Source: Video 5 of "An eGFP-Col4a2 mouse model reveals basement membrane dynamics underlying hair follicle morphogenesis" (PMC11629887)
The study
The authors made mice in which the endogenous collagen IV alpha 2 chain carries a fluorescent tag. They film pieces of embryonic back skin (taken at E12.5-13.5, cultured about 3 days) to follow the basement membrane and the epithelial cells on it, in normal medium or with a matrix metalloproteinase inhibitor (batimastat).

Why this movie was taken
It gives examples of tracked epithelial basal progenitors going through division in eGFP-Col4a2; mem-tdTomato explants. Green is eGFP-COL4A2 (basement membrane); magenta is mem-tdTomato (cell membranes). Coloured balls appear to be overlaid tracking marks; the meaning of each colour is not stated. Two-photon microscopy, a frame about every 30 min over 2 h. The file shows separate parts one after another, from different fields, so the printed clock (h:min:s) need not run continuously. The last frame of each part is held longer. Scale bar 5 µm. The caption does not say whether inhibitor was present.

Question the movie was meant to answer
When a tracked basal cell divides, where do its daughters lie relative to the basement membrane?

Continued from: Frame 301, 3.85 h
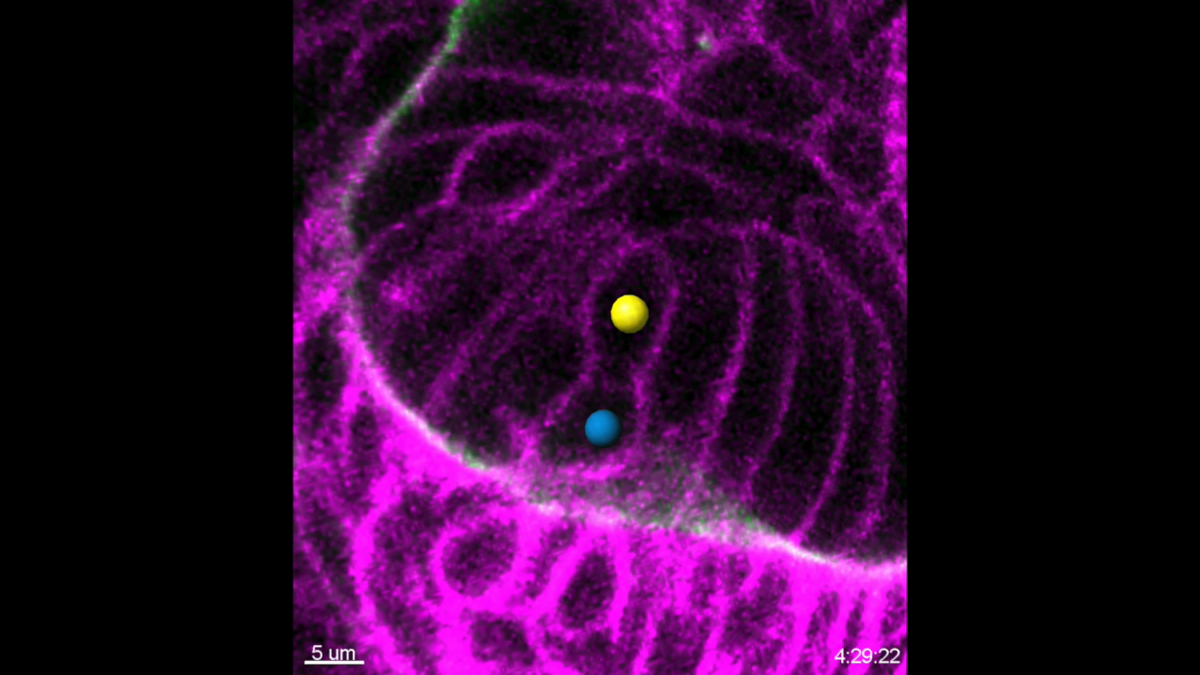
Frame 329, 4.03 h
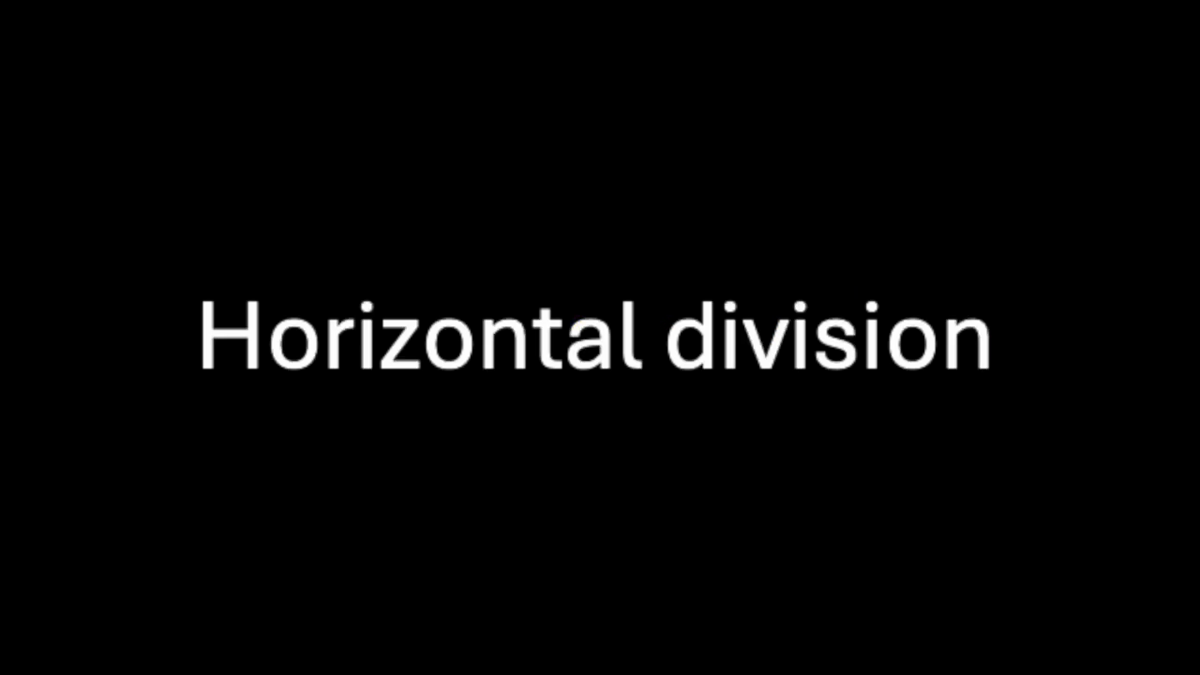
No cells or matrix are visible here: a title reading "Horizontal division" opens the second example, so the stacked daughters' later fate, including any reinsertion at the basement membrane, remains unknown. The previous tissue time point, 4:29:22, is confirmed as the last one for that progenitor.

The authors sort basal divisions by orientation: the first example opened under "Perpendicular division", and its daughters did separate inward and outward from the collagen IV sheet. By that contrast, "horizontal" should mean daughters separating along the sheet, though neither title defines its reference. In embryonic mouse epidermis, a spindle lying parallel to the basement membrane usually leaves both daughters on the matrix and widens the basal layer, whereas a perpendicular one, guided by cortical LGN and NuMA, sends one daughter inward (PMC6959978). The next part should test whether both daughters here keep bodies beside the COL4A2 boundary. It comes from a different field, so differences between the two examples cannot be read as change over time.

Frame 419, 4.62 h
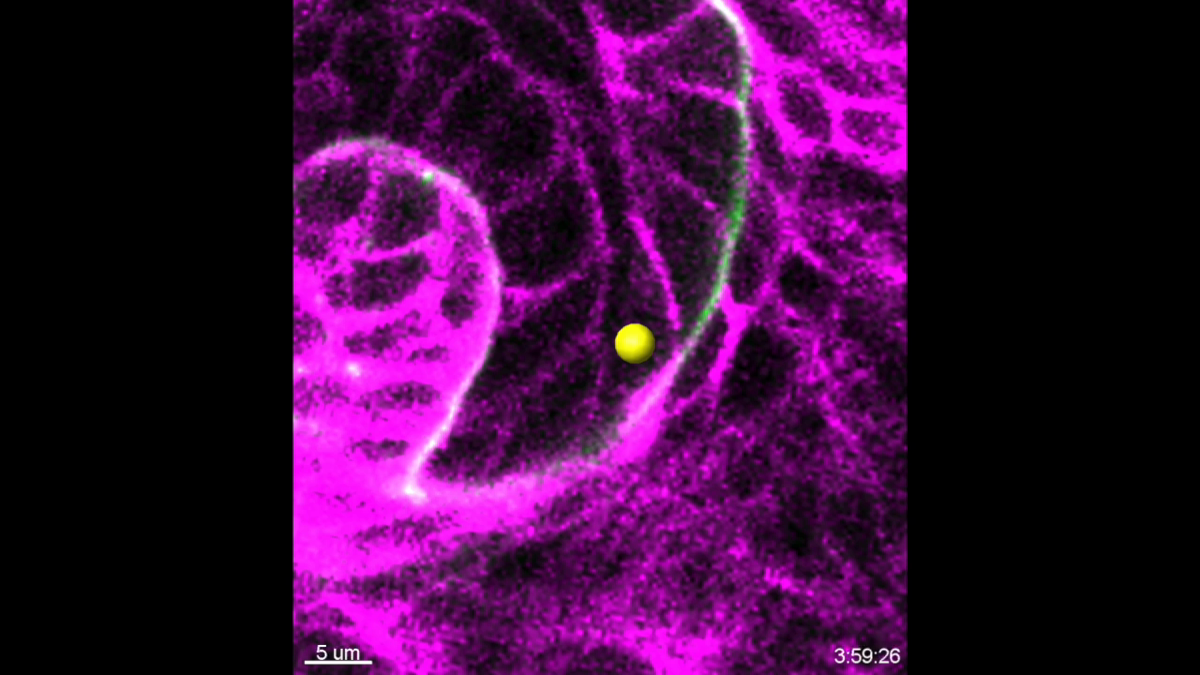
The second example shows an epithelial rim of a hair follicle curving around a compact, strongly mem-tdTomato-labelled cell cluster, probably the dermal condensate or early papilla. This is a different field, so nothing here follows from the earlier daughters. Collagen IV lines both faces of the rim: COL4A2 follows the papilla side to a sharp turn at the rim's tip, then returns along the outer side facing the surrounding dermis. Basal progenitors therefore have two stretches of one folded sheet to attach to, and "horizontal" has to be judged against the local stretch.

The tracked progenitor is probably still undivided. It carries one mark, about 3 to 4 µm from the outer COL4A2 line, between lateral membranes roughly 5 µm apart that lead toward that sheet. This slender shape suggests interphase or very early mitosis, although its far end is indistinct. The outer boundary has no obvious gap; where it broadens toward the tip, the sheet probably tilts through the section. If the title holds, both daughters should lie along this outer sheet.

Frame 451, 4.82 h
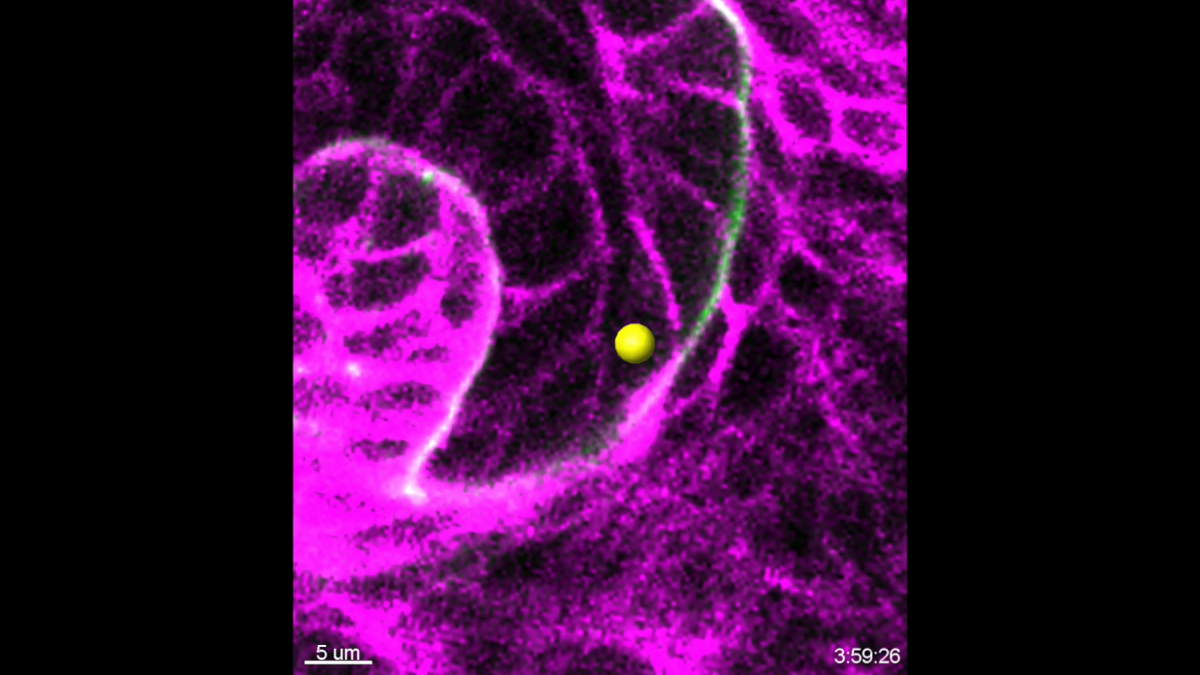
The tracked progenitor is still at the same biological moment: the clock reads 3:59:26, and its mem-tdTomato borders and the COL4A2 sheet are unchanged. Nothing can be inferred from this stillness about its cell-cycle progress or about matrix remodelling.

The held view does set up a useful test. The cell's clearer lateral border meets the outer collagen IV sheet obliquely, at roughly 50°, so the cell appears to lean away from the matrix instead of lying along it. In early embryonic mouse epidermis, interphase shape does influence division orientation (PMC6592681). If this shape alone guided the spindle, the daughters would tend to separate obliquely, one farther inward. A horizontal division would therefore suggest that mitotic rounding changes this shape, or that cortical or adhesion cues turn the spindle along the sheet. That remains a guess, because the cell's inner end is indistinct and one section does not show its full shape.

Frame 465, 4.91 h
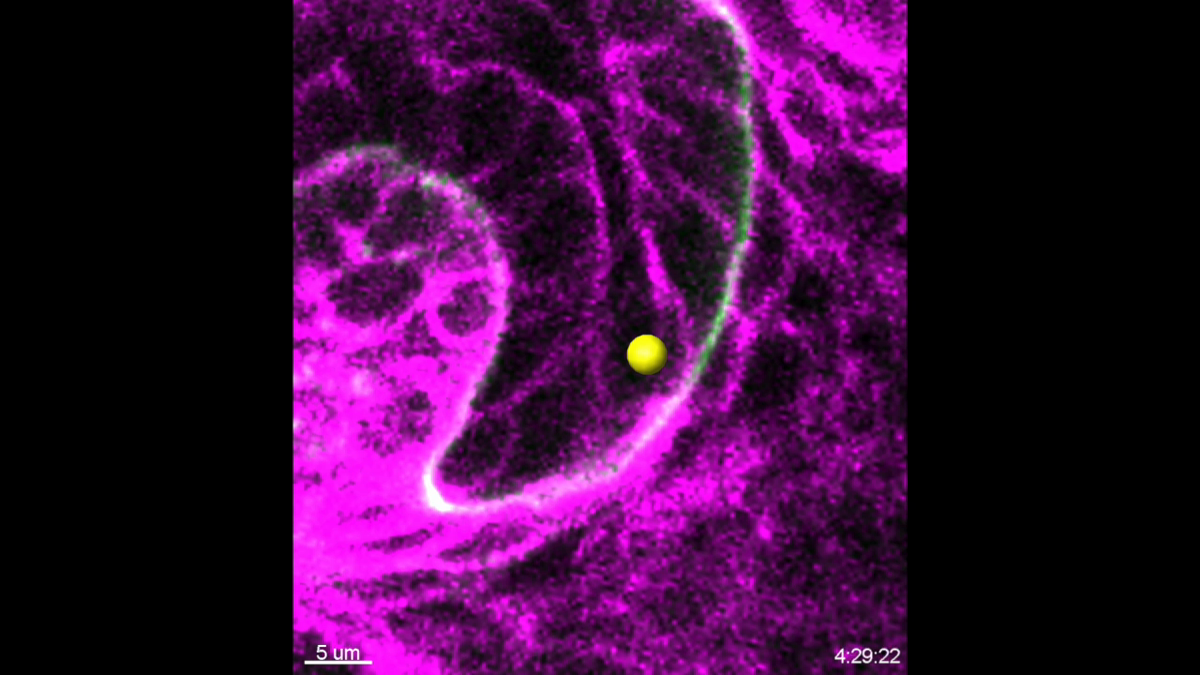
The tracked progenitor still appears undivided half an hour later, keeping one mark about 4 µm from the outer COL4A2 sheet. The mark moved about 1 µm, but the rim's tip and the nearby sheet shifted about 2 µm in a similar direction, so the cell probably rode along with the tissue instead of migrating over its matrix. Faint mem-tdTomato around the mark may enclose a slightly wider space, perhaps 6 µm instead of 5 µm, which could be early rounding. However, no closed oval or furrow is visible, so mitotic entry is unproven.

Collagen IV now traces a sharper, continuous curve around the tip, where it was hazy before. Papilla cell outlines and a faint border inside the rim also look different, so the section probably cuts the folded sheet more squarely. This supports the earlier reading of tilt and does not require new matrix deposition. With the local sheet clearer, a later division angle will be easier to judge.

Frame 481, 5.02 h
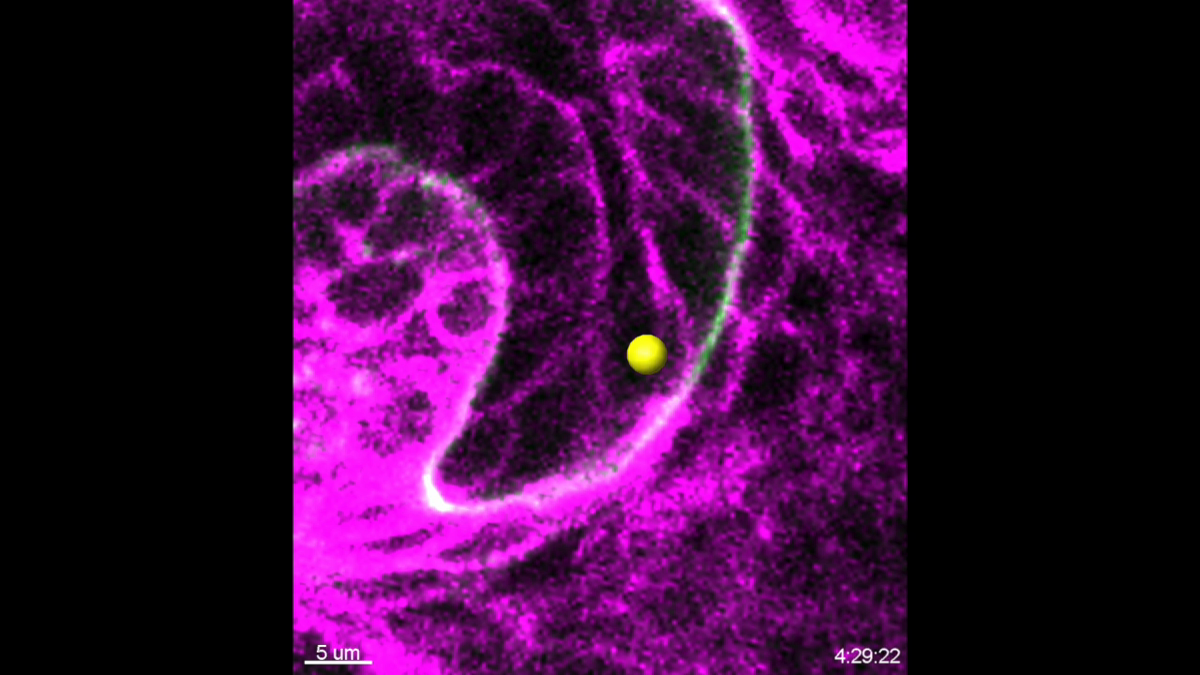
The tracked progenitor is still at the same biological moment: the clock reads 4:29:22, and its mem-tdTomato borders, the papilla cells and the COL4A2 sheet are unchanged. This stillness therefore does not show a pause before division or a static matrix.

The held view leaves early rounding possible but weakly supported. The border on the cell's outer side still slants toward the collagen IV sheet, while the one facing the papilla fades near the mark, so the apparent width of about 6 µm rests on one clear edge and one faint one. A mitotic cell would be expected to show a more complete, curved outline, as the first example's progenitor did before dividing. Its body lies close to the outer sheet, so basal attachment is likely, although no distinct foot can be traced. The division axis remains open.

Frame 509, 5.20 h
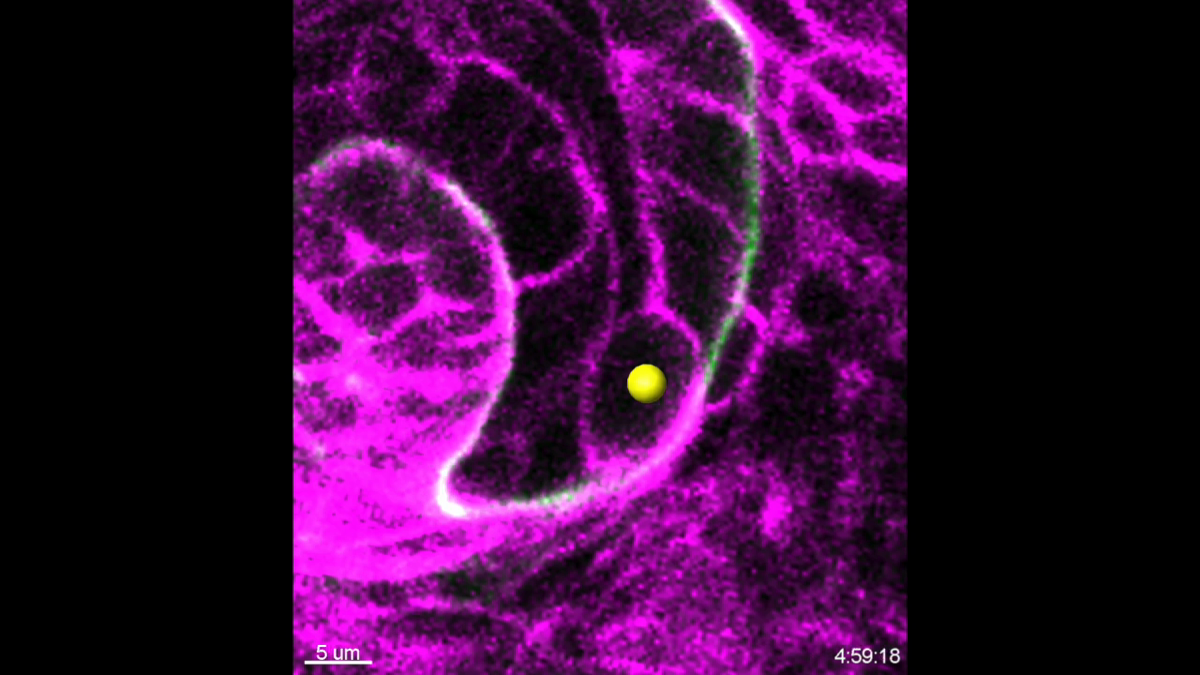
The progenitor has probably rounded up for mitosis while keeping its body pressed against the outer basement membrane. The faint, slanting borders of half an hour ago have given way to a nearly complete mem-tdTomato oval about 8 µm wide and 11 µm long, while cells farther along the outer sheet remain narrower and angled. Membranes across the field are also sharper, so a better-placed section contributes, but the curved outline now matches what the first progenitor showed before dividing.

Unlike that cell, this one shows no clear gap at its base: its outer side follows the curve of the COL4A2 sheet over several micrometres, suggesting broad basal contact. Its long axis now lies closer to the sheet than across it, so the earlier steep slant no longer predicts an inward division. If shape guides the spindle, both daughters should lie along the matrix. No furrow is visible, and the collagen IV boundary remains continuous.

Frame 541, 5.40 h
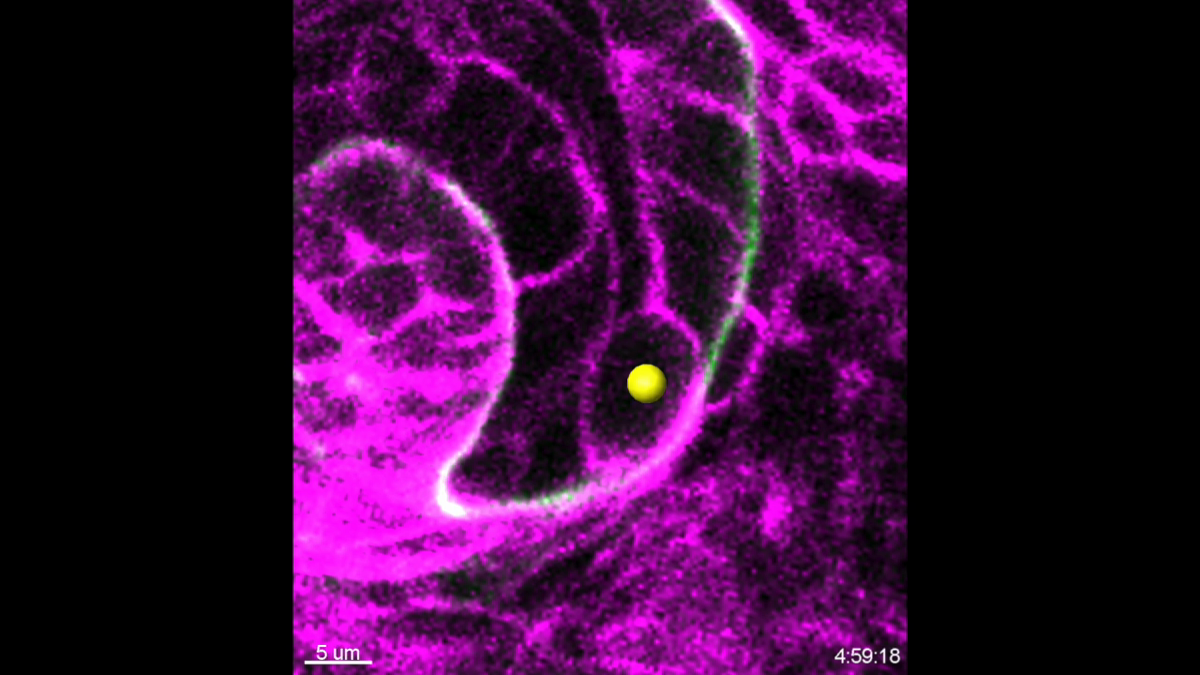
The tracked progenitor is still at the same biological moment: the clock reads 4:59:18, and its rounded mem-tdTomato outline and the COL4A2 sheet are unchanged. The stillness says nothing about how long mitosis lasts.

The held view refines two points from the last note. The cell sits in the bend of the outer basement membrane, so the sheet runs along its outer side and then curves beneath its lower end. Its long axis lies within about 15° of the nearest stretch, on the outer side, but some 30 to 40° from the stretch beneath its lower end. Shape therefore favours a division along the outer side. Broad basal contact remains an inference: membranes of dermal cells press against the other side of the sheet, and mem-tdTomato cannot separate them from the progenitor's own basal surface at this resolution. With no furrow or labelled spindle, the division axis is still open, and each daughter will need to be judged against the sheet nearest to it.

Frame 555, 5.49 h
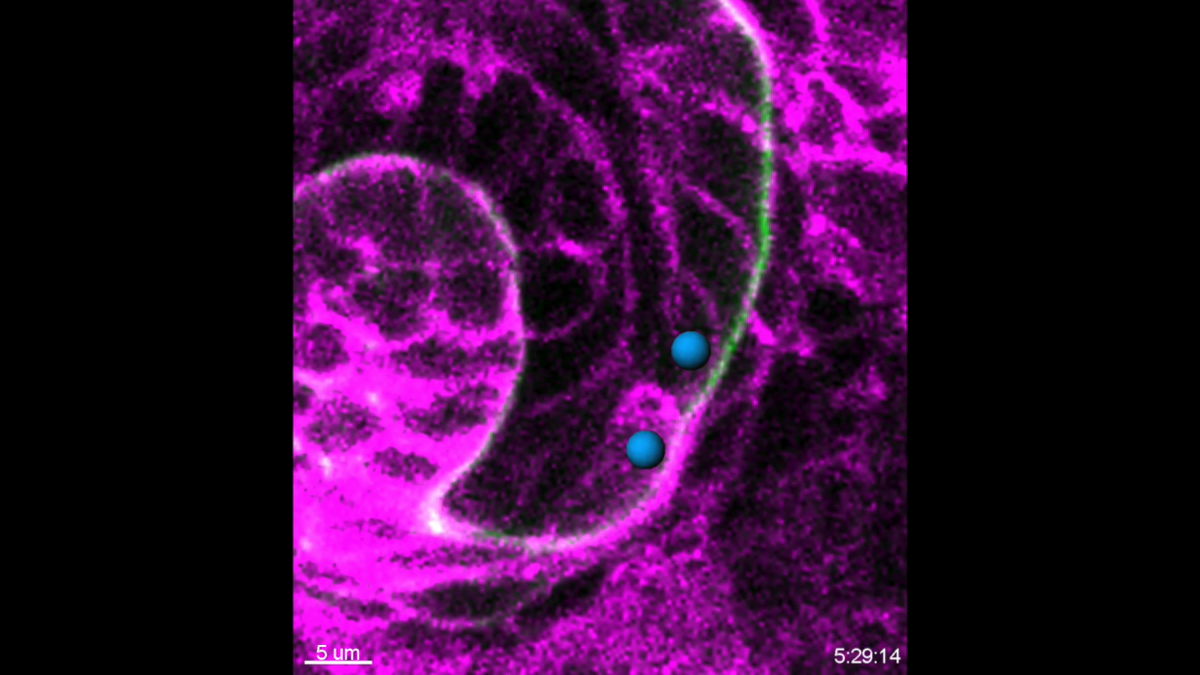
The progenitor has divided along the outer basement membrane, leaving both daughters basal. The single rounded cell is replaced by two marked daughters about 8 µm apart, and the line joining them runs within roughly 10° of the nearest COL4A2 sheet. Each mark lies only 2 to 3 µm from that sheet, unlike the first example's stacked pair, so both daughters probably have matrix contact, although adhesions are unlabelled. The axis is also within about 15° of the rounded mother's long axis, so her mitotic shape could account for it; her earlier interphase slant was no guide.

Mem-tdTomato forms a bright arch between the marks, probably the new daughter interface seen obliquely, perhaps with membrane delivered during cytokinesis. The upper daughter's outline is faint, so complete separation is unproven.

The collagen IV sheet remains continuous but has changed its curve: it bowed outward by about 0.6 µm around the mother's lower side and now dents inward by about 0.4 µm beside the bright arch. In embryonic mouse skin, dividing basal cells that stay attached pull the basement membrane inward (PMC10557719), so tension at the cleavage site would fit, although a shifted section could contribute. On the papilla-facing side, a large rounded cell now shows a short bright membrane across it, possibly an untracked division.

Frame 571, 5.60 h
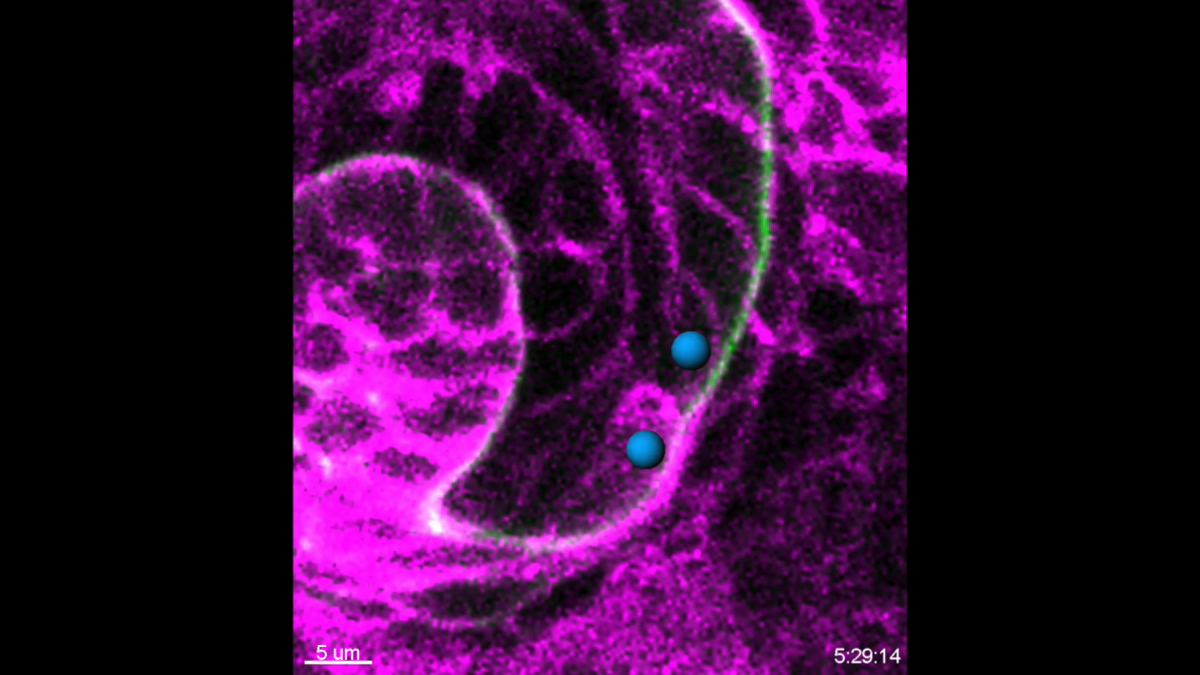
The two daughters are still at the same biological moment: the clock reads 5:29:14, and their mem-tdTomato membranes and the COL4A2 boundary are unchanged. The stillness does not show that both have settled on the matrix; they are at most about 30 min old, since the mother was still undivided at 4:59:18.

The held view makes the earlier reading of the bright arch as the new daughter interface less secure. The patch is about 5 µm wide, with a small dark centre, and caps the lower daughter instead of forming a line midway between the sisters. The upper daughter sits in a much darker space. Sisters should inherit similar amounts of mem-tdTomato, so this contrast probably means the section grazes the lower cell's surface or a folded membrane near the cleavage site, not that the two differ in identity. Both bodies lie close to the collagen IV sheet, but abscission and adhesion remain unresolved.

